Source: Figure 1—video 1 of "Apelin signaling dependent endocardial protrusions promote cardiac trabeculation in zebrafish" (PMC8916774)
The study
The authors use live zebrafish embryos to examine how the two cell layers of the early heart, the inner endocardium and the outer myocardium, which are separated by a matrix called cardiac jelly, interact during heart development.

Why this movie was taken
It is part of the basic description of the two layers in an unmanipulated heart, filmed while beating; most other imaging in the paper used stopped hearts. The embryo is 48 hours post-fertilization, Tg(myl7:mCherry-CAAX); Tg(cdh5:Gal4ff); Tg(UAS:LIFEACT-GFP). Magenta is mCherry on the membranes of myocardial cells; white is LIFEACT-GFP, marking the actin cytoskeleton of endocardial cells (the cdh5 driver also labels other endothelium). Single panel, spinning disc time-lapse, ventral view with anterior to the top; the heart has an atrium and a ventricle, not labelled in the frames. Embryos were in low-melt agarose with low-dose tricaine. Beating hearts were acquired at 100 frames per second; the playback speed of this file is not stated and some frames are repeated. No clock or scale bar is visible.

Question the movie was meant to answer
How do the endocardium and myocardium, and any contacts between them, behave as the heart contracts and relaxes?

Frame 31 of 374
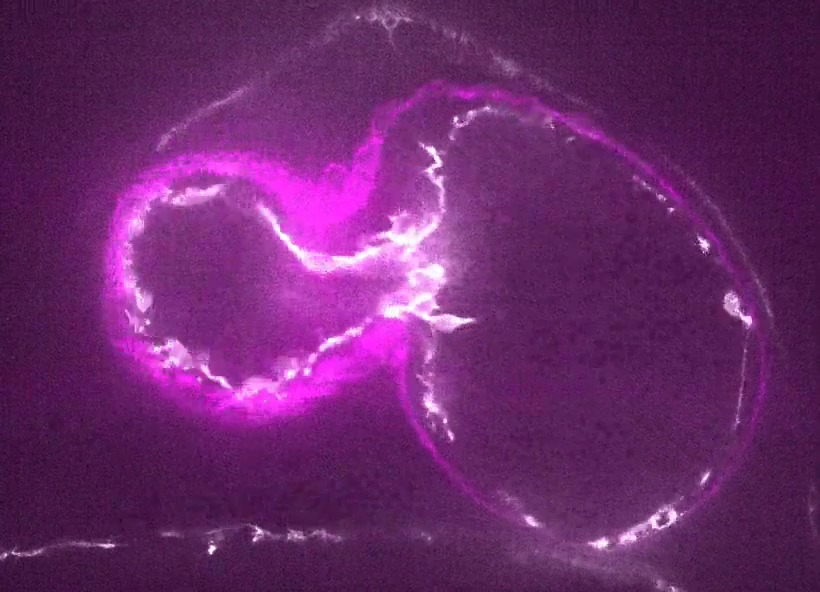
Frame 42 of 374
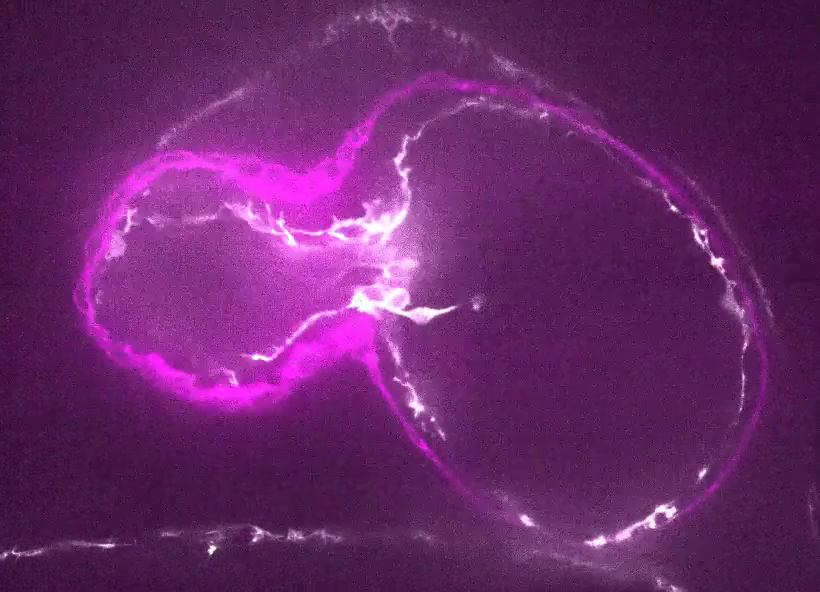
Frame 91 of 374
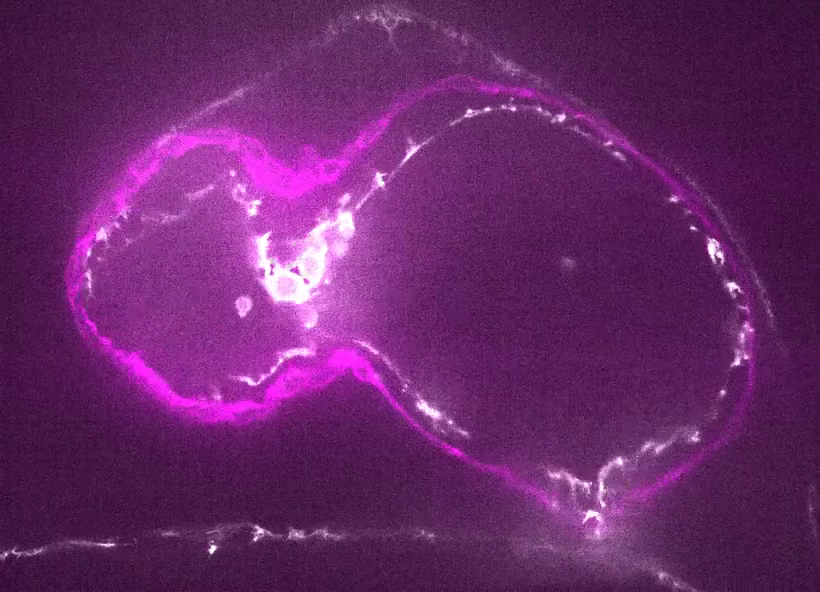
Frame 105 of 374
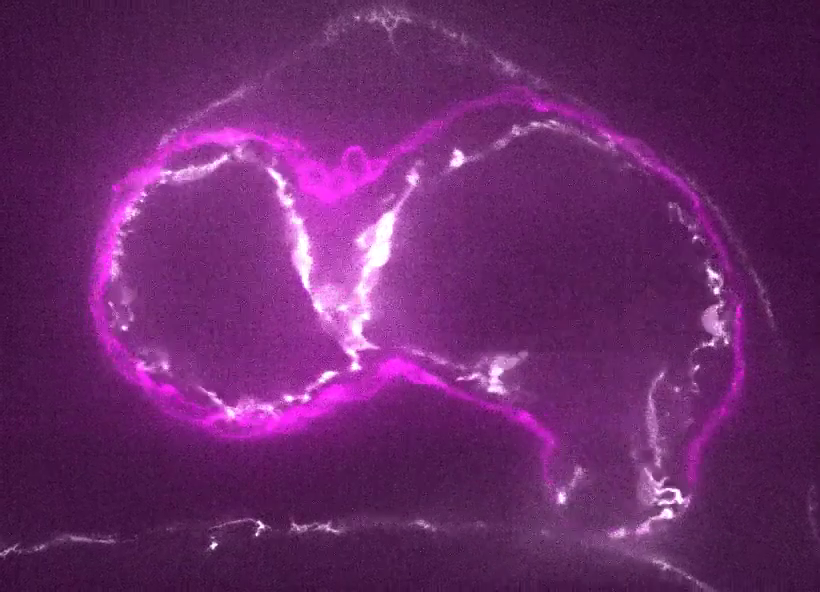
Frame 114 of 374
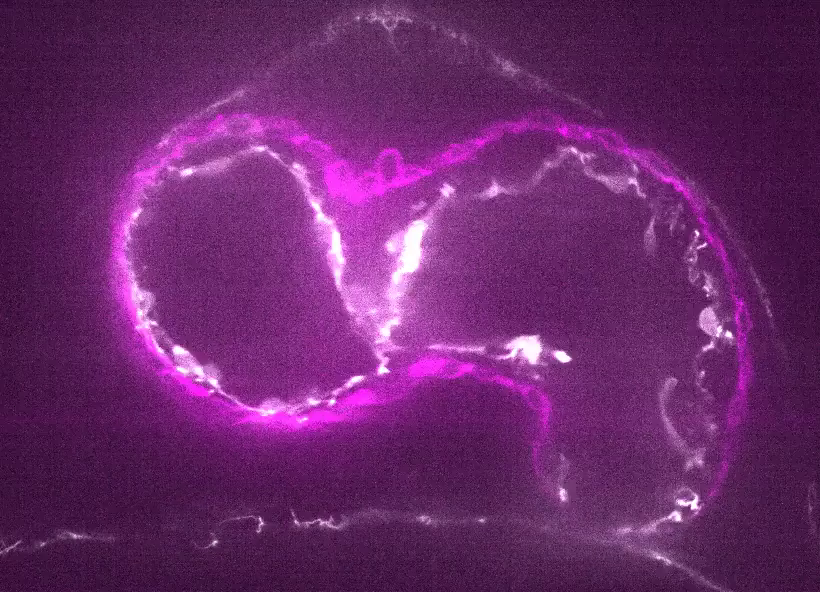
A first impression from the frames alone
The canal projection may be a tethered cell that flips from atrium to ventricle every beat. Seen: during ventricular contraction a spindle-shaped, LIFEACT-positive projection from the lower canal points into the atrium, with a round body beyond its tip (clear at 151-171 and 287-309; faint at 42-54, 177 and 320-330). It bends at its base (64, 202, 341), blurs in the canal gap (75, 213, 351), then is lost. Soon afterward a round body appears on the ventricular side, with a smaller dot under the upper cushion, at nearly the same positions in all three beats (91; 222; 362-368). By eye, the body lies at a broadly similar distance from the lower canal apex on both sides. Freely flowing blood cells should not return so precisely. Inference: one stalked cell or strand swings through the canal with reversing flow, like a primitive flail. My notes treated the ventricular bodies as probable blood cells. No frame shows the body crossing, so the link is a guess.

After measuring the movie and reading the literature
A tethered cell may whip through the heart canal
In one two-day-old zebrafish heart, a fluorescent stalk with a small round body beyond its tip points from the canal into the atrium while the ventricle contracts, folds back into the canal as the ventricle relaxes, and is followed by a body on the ventricular side in 3 of 3 beats, though the crossing and the stalk on that side were never seen.

First, what is missing. No frame shows the body crossing the canal, no thread was found on the ventricular side (0 of 7 frames), and this is one heart for about a second. The claim is kept to that.

At 48 hours the zebrafish heart has no valve leaflets, and published work finds flow reversal strongest at the atrioventricular canal on days two and three (PMC2773122). This movie, made to show touchdowns of endocardium on myocardium, seems to have caught something moving with that flow.

During ventricular contraction a bright spindle rooted on the lower lip of the canal points into the atrium with a small round body beyond its tip. A ridge runs from the body towards the spindle in 17 of 21 frames, against 1 of 7 frames of free bodies; an earlier version of this test with coordinate errors was inconclusive. As contraction ends the spindle folds, blurs back into the canal and vanishes. One or two original frames later a body of similar size stands in the ventricle, with a dot under the upper cushion. This order holds in 3 of 3 turnovers.

The beats are separate recordings, not a loop. The body enters the atrium within 3 px and stands in the ventricle within about 6 px in 3 of 3 beats, at sites about 290 px apart. Beats 2 and 3 then agree along the atrial path within 1-8 px in 10 of 11 frames; beat 1 does not: the body leaves view and lies 7-24 px away where detected. Two free bodies, by contrast, were not detected at the same phase in the other beats checked. They also account for both chambers being occupied at once, the first reader's refutation test.

That one object crosses is therefore inference, about 75%. Two separate tethered objects, one on each side, are the main rival, about 20%. That flow drives the swing was not tested.

Identity is open. The stalk carries an endothelial reporter, but the driver also labels round luminal cells. A later study found almost no haematopoietic cells on the endocardium at 50 hours and none on the valve (PMC11366026). A snagged blood cell, an extruding canal cell or a bleb all fit a body of about 4-6 micrometres (estimated scale).

The source paper counts a minority of protrusions that point to the lumen (Figure 1 supplement 1), but shows no canal stalk in the passages and figures examined. No other movie could show it, and my searches found no description. Fast volumes with gata1 or cd41 markers would settle path and identity.

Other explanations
1. Free labelled cells passing at the same phase: about 4%. Against: entry within 3 px in 3 of 3 beats; ventricular site within about 6 px in 3 of 3; 2 free bodies not recurring. For: beat 1 path differs. 
2. Two tethered objects, one on each side, moving through the single plane: about 20%. For: 0 of 7 ventricular frames show a thread; round bodies fixed to the ventricular wall also recur; the plane is single. Against: the atrial spindle turns back into the canal just before the ventricular body appears, 3 of 3; the ventricular body hangs in open lumen. 
3. Whole canal endocardium moving out of plane: about 3%. Lower leaflets stay in view while the spindle goes. 
4. Loop or duplicate-frame artefact: excluded. 
5. Identity within the favoured account: snagged blood or haematopoietic cell on an endocardial strand (about 25-30%); extruding or dying canal cell; bleb or fragment. No marker here separates them.
The first reader's refutation (both sides occupied at once) is met at 84-97 and 285-290 only by the non-recurring free bodies at other positions.

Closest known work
PMC11366026 (passages read) is the nearest: haematopoietic cells attached to zebrafish endocardium, filmed beating at 100 fps. Same: round cells held to endocardium. Differs: almost none at 50 hpf, no movement in the lumen, never on the valve. Left as new: a stalked body at the unvalved canal at 48 hpf that changes side each beat, in one heart. 
PMC2773122 (passages read): reversing flow strongest at the AV canal on days 2-3; supplies the likely driver, no tethered cell in the passages read. 
PMC6858381 (passages read): immune cells on injured beating hearts; no canal stalk in the passages read. 
PMC4894956, PMC8794269 (not opened; abstract openings): tissue movements of valve leaflets.

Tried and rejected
Fixed-box blob detector swamped by cushion and spindle. First thread test: inconclusive, and wrong coordinates at frames 37 and 44; replaced by a check. Stalk length by eye (about 75-107 px atrial, about 100 px ventricular) is compatible with one tether but not measured. Reversed playback rejected: atrial contraction starts at the inflow, and the free atrial body drifts towards the canal during refilling. Slow motion is no sign of tethering: the free ventricular body is slow too. Colour difference between bodies follows saturation. Tests that could not be run: volume tracking across the canal; blood markers; a second heart.

